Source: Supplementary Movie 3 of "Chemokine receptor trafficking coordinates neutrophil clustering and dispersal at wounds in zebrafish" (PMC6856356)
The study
The authors wound the fin of living, anaesthetised zebrafish larvae 3 days after fertilization, film neutrophils, and test what the chemokine receptors Cxcr1 and Cxcr2 do in them.

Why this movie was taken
It gives higher-resolution examples of neutrophils in a wounded Tg(lyz:Cxcr1-FT) larva. Neutrophils express Cxcr1 fused to a fluorescent timer (sfGFP plus tagRFP) under the lysozyme C promoter. Only sfGFP is shown (green): it marks the receptor, matures in under 10 min and is quenched in acidic surroundings. There are two panels. Left, labelled "mobilization": neutrophils in the caudal hematopoietic tissue, where they are produced, near the wounded ventral fin. Right, labelled "chemotaxis": neutrophils entering and migrating in the ventral fin. White arrows mark example cells; in the first and last frames they are at the same positions. Frames are 30 s apart (30 frames, about 15 min); time since wounding is not stated. Wound position and direction are not labelled. Scale bars 10 µm.

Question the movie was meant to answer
Where in the neutrophil is Cxcr1 found after a fin wound, and does its distribution change over time in either panel?

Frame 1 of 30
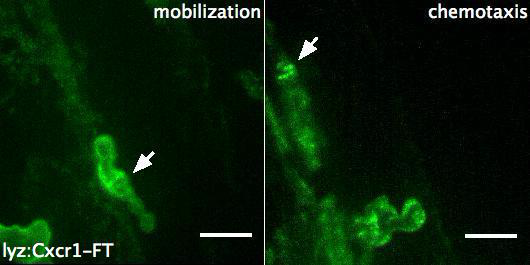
Neutrophils made in the caudal hematopoietic tissue leave it after a fin wound and crawl through the ventral fin, guided partly by Cxcl8-family chemokines; in other zebrafish work, loss of Cxcl8a reduces neutrophils at the injury (PMC5470028). They sense these through G-protein-coupled receptors such as Cxcr1 and Cxcr2. A receptor can bind extracellular ligand only while it sits on the plasma membrane. In human neutrophils, CXCL8 drives CXCR1 and CXCR2 inside, and CXCR1 seems to recycle to the surface faster than CXCR2 (PMC6321254). The sfGFP on Cxcr1 reports this traffic: surface receptor should outline the cell, receptor in mildly acidic vesicles may appear as internal spots, and strongly acidic compartments should dim it.

In the hematopoietic tissue, the arrowed neutrophil is already elongated, with a thin extension, and Cxcr1 traces much of its edge, so a good share of the receptor is probably at the surface. A neighbour cut off by the field edge also has a sharp rim. In the fin panel, the receptor looks patchier: a neutrophil with two lobes joined by a narrow neck, perhaps squeezing through tissue, carries Cxcr1 in clumps as well as along its rim, and the arrowed cell shows short bright streaks. This hints at partial internalization, but membrane folds could look similar, and one frame shows neither direction of travel nor change.

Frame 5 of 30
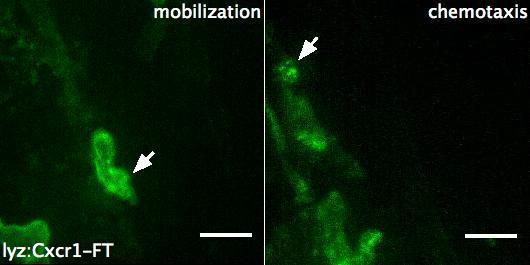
Over these two minutes the neutrophils reshape quickly, while Cxcr1 keeps a different distribution in each tissue. In the hematopoietic tissue, the arrowed neutrophil withdraws most of its thin extension, mainly in the first minute, yet its body hardly moves. Cxcr1 still follows its edge, so retraction brings no obvious loss of surface receptor.

In the fin, the two-lobed neutrophil draws its outer lobe into the body, rounds into one oval and largely leaves the field. The lobe was therefore more likely a trailing part or an abandoned protrusion than a front squeezing forward. Its Cxcr1 remains along the rim but beaded, which fits vesicles just under the membrane or membrane ruffles. Farther up, another neutrophil sends a faint protrusion into the fin while its brighter Cxcr1 stays behind; the protrusion may look dim simply because it is thin or out of focus. The arrowed cell's spots rearrange between frames without a trend.

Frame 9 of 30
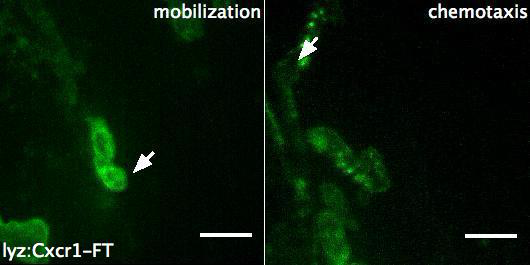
In the fin, a neutrophil is now moving its body into the protrusion it sent out earlier, and its Cxcr1 goes along as discrete spots. The tip first broadens into a faint, thin-rimmed lobe. The brighter material then spreads forward, and by the end a row of spots runs through the middle of the cell towards that lobe while the rear pulls up. This is probably cytoplasm and vesicles being drawn forward by protrusion and rear contraction. Spots this distinct favour endosomal receptor over membrane folds, though some receptor still outlines the front.

The arrowed fin neutrophil's clustered spots also string out and advance, mostly in the last 30 s, with a dim process trailing behind, so its rearrangement now has a direction.

In the hematopoietic tissue, the arrowed neutrophil retracts and rounds its lower end, leaving two rounded parts joined at a waist, or possibly two touching cells. Cxcr1 still outlines both continuously, so shape change alone does not make it spotty.

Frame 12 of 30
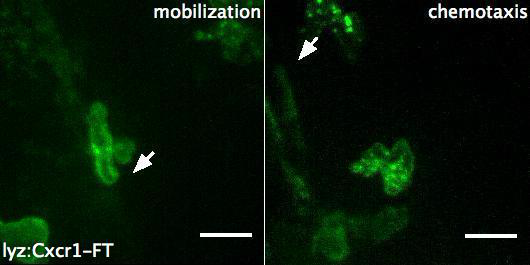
In the fin, the advancing neutrophil completes its step by pulling its long rear into the body. The rear first narrows, then is largely drawn in over the next 30 s, and the cell ends farther into the fin as two joined lobes. Cxcr1 gathers into coarse internal clumps with only a thin rim, probably vesicles packed together as the cell shortens; brightening alone could reflect compaction or focus. The arrowed neutrophil has left its mark and extends a faint lobe ahead of very bright spots. Below, another cell sends out a similarly dim protrusion, so dim fronts recur here.

In the hematopoietic tissue, the arrowed neutrophil loses its waist and elongates, which favours one cell, while a rounded lobe buds from its side. Cxcr1 still lines its edge. However, a neutrophil spreading in at the field edge shows speckled Cxcr1, so spots are not exclusive to the fin panel.

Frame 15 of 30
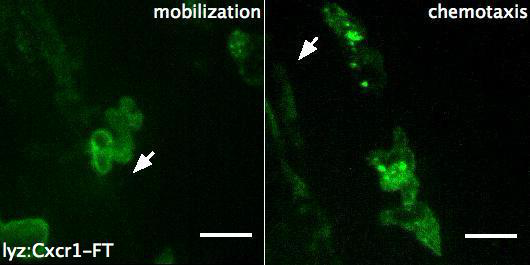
Neutrophils in the fin keep crawling, but they do not all carry Cxcr1 in the same form. The lowest cell pushes its dim protrusion forward, turns it at a sharp corner, then draws its rear in, advancing roughly 10 µm in 90 s. Its receptor stays fairly diffuse with a faint edge, so coarse spots are not needed for movement. In the originally arrowed cell, a bright spot moves into the dim front and others string out behind it. Spots this separate from the edge strengthen the case for receptor in vesicles, probably carried by cytoplasmic flow or motors. The clumped neutrophil barely advances, keeping its bright clumps central while thin, dim processes extend both ways; one meets the lowest cell, so its ownership is uncertain.

In the hematopoietic tissue, the arrowed neutrophil's side lobe grows into several bulbs as the main body shortens, probably by transfer of cytoplasm, though an overlapping second cell is possible. Cxcr1 still outlines the older part, and the new lobes lack bright spots.

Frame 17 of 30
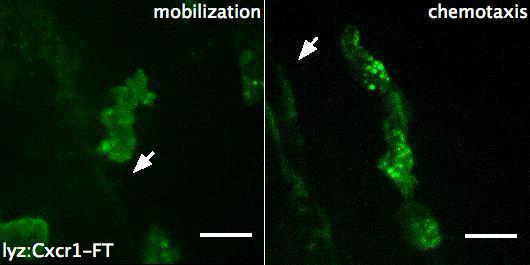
Neutrophils in the fin redistribute their internal Cxcr1 within a minute without clearing it. In the originally arrowed cell, trailing spots catch up with the leading one and cluster near the front, leaving a dim rear with a faint rim; the spots are probably vesicles swept forward as the rear contracts. The clumped neutrophil lengthens, and its coarse clumps loosen into many smaller spots, which supports the idea of vesicles packed together by cell shape. A dim process from it reaches back almost to the cell above, though that cell's own front may contribute. The lowest neutrophil draws in its extensions, rounds up and now looks finely speckled, so its earlier diffuse pattern was not fixed.

In the hematopoietic tissue, the arrowed neutrophil shifts its body into the new lobes and elongates as its rear follows. Its sharp Cxcr1 outline gives way to a more even signal with one bright rear patch. This could be early internalization, but folded membrane or a focus change is equally plausible. Neighbours at the field edges remain speckled.

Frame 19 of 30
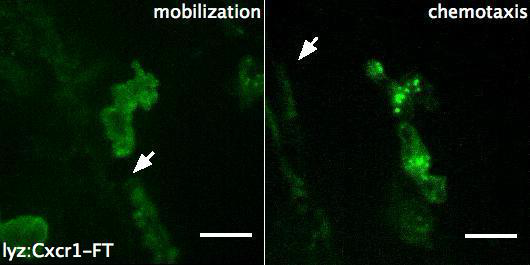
In the fin, the originally arrowed neutrophil pushes its Cxcr1 spots into a new front faster than its rear can follow. It first shortens with the spots clustered, then becomes an hourglass: a thin neck joins a round rear bulb to a front where spots fan out, some towards a faint side lobe. It is probably squeezing through tissue while choosing between protrusions. Spots spreading into a side branch argue further for mobile vesicles. The clumped neutrophil withdraws its backward process, then extends a dim, thin-rimmed lobe ahead of a central cluster. The lowest cell blurs, probably leaving focus, so its receptor cannot be judged.

In the hematopoietic tissue, the arrowed neutrophil again shows Cxcr1 outlining its rear half, but bright receptor stays at the rear, first as two spots and then as a weaker crescent at the tip. The receptor there could be in early endosomes, or in membrane gathered and folded as the rear retracts; the place fits folding at least as well. A second neutrophil stretches rapidly in from the field edge with uneven, mildly speckled Cxcr1, lacking the fin cells' intense spots.

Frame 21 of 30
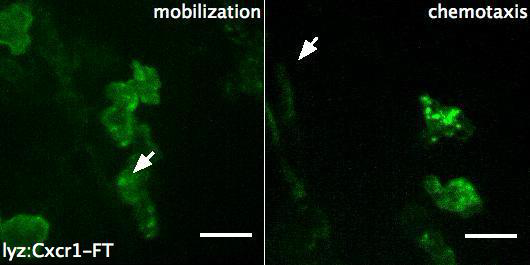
In the fin, the originally arrowed neutrophil resolves its choice between protrusions. Its rear bulb is drawn in and the Cxcr1 spots gather behind a new, dim lobe; 30 s later the body has moved roughly 8 µm along that lobe's path, and the small spotted bulge on its other side is gone. Spots now fill the body and line the tapering rear, while the new front is again faint. Vesicles are thus probably carried passively with the body after the front has formed. The clumped neutrophil also pulls up its rear and rounds, and its coarse cluster disperses into a finer, more even signal, so clumping remains reversible.

In the hematopoietic tissue, the second neutrophil extends until its dim front reaches alongside the arrowed one, then shortens from behind, keeping a few modest spots. The arrowed cell folds into more lobes but barely travels in this minute. Cxcr1 still traces its edge, yet a bright spot now holds at its waist and another at its rear tip, so it may carry some receptor inside, unless folded membrane makes both. A newcomer at the field edge is cleanly rimmed.

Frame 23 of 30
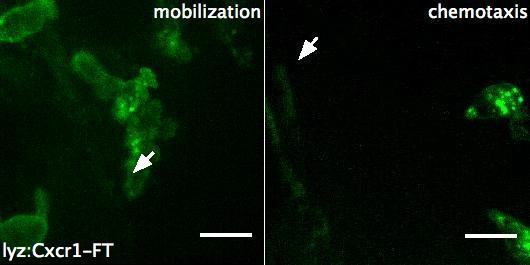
In the fin, both remaining neutrophils crawl toward the same side of the field, suggesting a shared cue or tissue path; one keeps its pace of about 12 µm per minute while the formerly clumped one speeds up. The originally arrowed cell abandons its lower lobe and sends a thin, dim protrusion up and forward; 30 s later its body has followed, leaving a spotted rear bulb on a faint neck. Cxcr1 spots again move in after the front forms. The formerly clumped neutrophil elongates, then draws its rear forward by about 9 µm in 30 s and partly leaves the field. Distinct bright patches reappear while it is stretched, so my idea that shortening alone packs vesicles into clumps is too simple.

In the hematopoietic tissue, the arrowed neutrophil extends a process about 10 µm long away from its lobed body, with Cxcr1 outlining the tip, as expected for surface receptor. The second neutrophil pulls up its rear and pushes dim lobes past the arrowed cell's side. Bright spots appear where the two press together, but overlapping membranes could explain them as well as internalization. Two neighbours at the field edges stay rimmed while elongating or protruding, whereas one near the opposite edge is patchy.

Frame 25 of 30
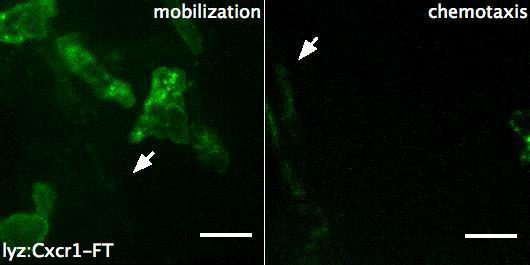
In the hematopoietic tissue, the arrowed neutrophil appears to mobilize: it moves out along the process it had extended and pulls free of the second neutrophil. It is probably the elongated cell that now stands clear, because its lobes are drawn in behind that process. Its Cxcr1 is brightest at both ends, with a strong patch at the retracting rear. The second neutrophil spreads a wide, thin-edged sheet in front and withdraws its lower process by about 10 µm over the minute, leaving a bright spot at the stub. Cxcr1 still traces its margin, but bright patches and small spots persist inside after separation, so overlap between cells cannot explain them all. Some receptor may be in vesicles here too, although membrane folded by retraction could look similar. A third, spotted neutrophil threads quickly past the sheet, its front advancing about 12 µm in 30 s if this is one cell. A neighbour at the field edge turns patchier, whereas another stays smoothly rimmed.

In the fin, both tracked neutrophils crawl out of the field. The last visible part of one keeps discrete Cxcr1 spots, some along its rim, with no sign that they clear first.

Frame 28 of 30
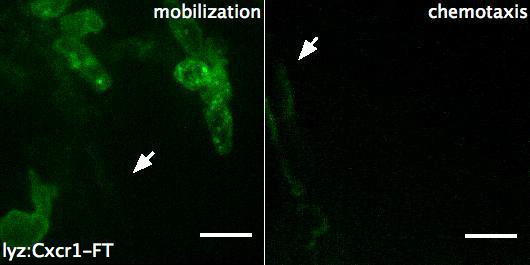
In the hematopoietic tissue, neutrophils that stay in view remain motile, and several now carry Cxcr1 both at the edge and in separate internal spots. The broad, sheet-like cell collapses its sheet within 30 s, leaving a narrow rear with two bright spots. It pulls that rear in over the next 30 s and rounds into a ring-shaped outline studded with bright patches, probably through actomyosin contraction. The third neutrophil, which had threaded past it, contracts into a spotted, lobed shape, elongates back toward it, then draws in its hooked rear as the two meet. The separated elongated cell, probably the originally arrowed one, also shortens, with a bright spot that stays at its withdrawing end for over a minute.

Spots visible in the third neutrophil while it stands clear of other cells make overlap unlikely and favour some vesicular receptor. The lower edge cell stays smoothly rimmed while extending a pointed process, so this is not uniform.

In the fin, the last neutrophil has left; the remaining faint strands stay put and are probably background tissue.

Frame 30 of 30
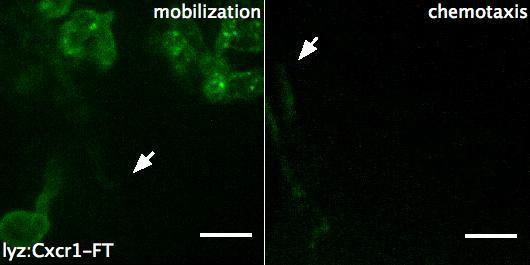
In the hematopoietic tissue, neutrophils contract and regroup while several keep Cxcr1 both at their edge and in internal spots. The elongated cell in the crowded group pulls its lower end up by roughly 9 µm in 30 s, making a compact, lobed mass crowded with bright spots. By the end the mass has spread apart: a small rounded cell holds one intense spot, and neighbouring profiles, some rimmed, reach toward the field edge. Compaction probably concentrated vesicles and folded membrane together, but spots persist after spreading. The separate elongated cell also draws in its rear and broadens, with ruffled margins and a few spots, whereas the lower edge cell stays smoothly rimmed as its process narrows.

The empty fin adds nothing new. Overall, fin neutrophils carried mostly spotted Cxcr1 while in view; hematopoietic neutrophils began mainly rimmed, and some later became spotted as they moved. The originally arrowed neutrophil, if it is the separate cell, went from a continuous outline to an outline with patches. Partial internalization is the likely reading, but without a membrane marker, and with cells overlapping, it is not proven cell by cell.

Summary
Neutrophils made in the caudal hematopoietic tissue leave it after a fin wound and crawl through the fin, guided partly by chemokines. Cxcr1 can bind extracellular chemokine only at the plasma membrane; in human neutrophils, CXCL8 drives CXCR1 inside (PMC6321254). Here sfGFP follows that traffic, except in strongly acidic compartments, where it is quenched.

In the fin, neutrophils advanced by extending a dim front, then moving the body in and drawing up the rear. One had completed such a step by 5.5 min; another squeezed into an hourglass at 9 min and moved roughly 8 µm between 9.5 and 10 min. Their Cxcr1 was mostly in mobile internal spots, probably vesicles. The tracked cells were leaving the field by 12 min, and the fin was empty by 13.5 min.

In the hematopoietic tissue, Cxcr1 first outlined the arrowed neutrophil. Its centre shifted about 11 µm between 4.5 and 9.5 min as it moved into new lobes; it then sent out a process and, probably, left along it from about 11.5 min. Speckled neighbours were visible by 5.5 min. From about 11 min, neutrophils crowded, separated and regrouped, several carrying both rim and spots.

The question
The movie answers this partly. In the hematopoietic tissue, Cxcr1 is largely at the cell edge in the arrowed neutrophil before it moves (frames 1–12). Bright patches and spots join the rim as it mobilizes (frames 17–28), and spots appear in several neighbours, while the lower edge cell stays rimmed. In the fin, Cxcr1 is mostly in internal spots with a weaker rim (frames 12, 19 and 23), though one cell was diffuse for a while. Fin spots rearrange without a lasting shift between surface and interior. This fits partial internalization upon mobilization and fin entry, which is how the authors describe the movie. The difference between panels is clear; the change within one cell is modest and less certain, because cells overlap, retraction folds membrane, and membrane and endosomes are not separately labelled.

A companion movie argues that being in the fin is not enough: neutrophils drawn into an unwounded fin by LTB4 show mainly smooth outlines, and after wounding of the fin receptor becomes more spotted there, but not in the same larva's hematopoietic tissue.

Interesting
First, Cxcr1 spots repeatedly enter a dim front after it forms (frames 19–23). Vesicles may be carried by cytoplasmic flow rather than steering the front. I am fairly sure of the order, but not of the mechanism. Imaging faster with a membrane marker and an endosome marker, with and without myosin inhibition, would test this.

Second, neighbouring neutrophils in the hematopoietic tissue differ: the lower edge cell keeps a smooth rim while others become spotted (frames 23 and 30). Local ligand could explain this: in a companion movie, neutrophils near the wound lack strong spots when Cxcl8a is depleted but show many when Cxcl8b is depleted, although these are single larvae filmed at different times. Maturation or focus remain possible; my confidence is moderate. Volume imaging of tracked cells with a Cxcl8a reporter would help.

Third, a coarse Cxcr1 cluster disperses and bright patches later return within one fin neutrophil (frames 15–23). Vesicles may pack and spread as the cell deforms, rather than being newly internalized. My confidence is low to moderate. Photoconverting surface-labelled Cxcr1 would separate new uptake from rearrangement.

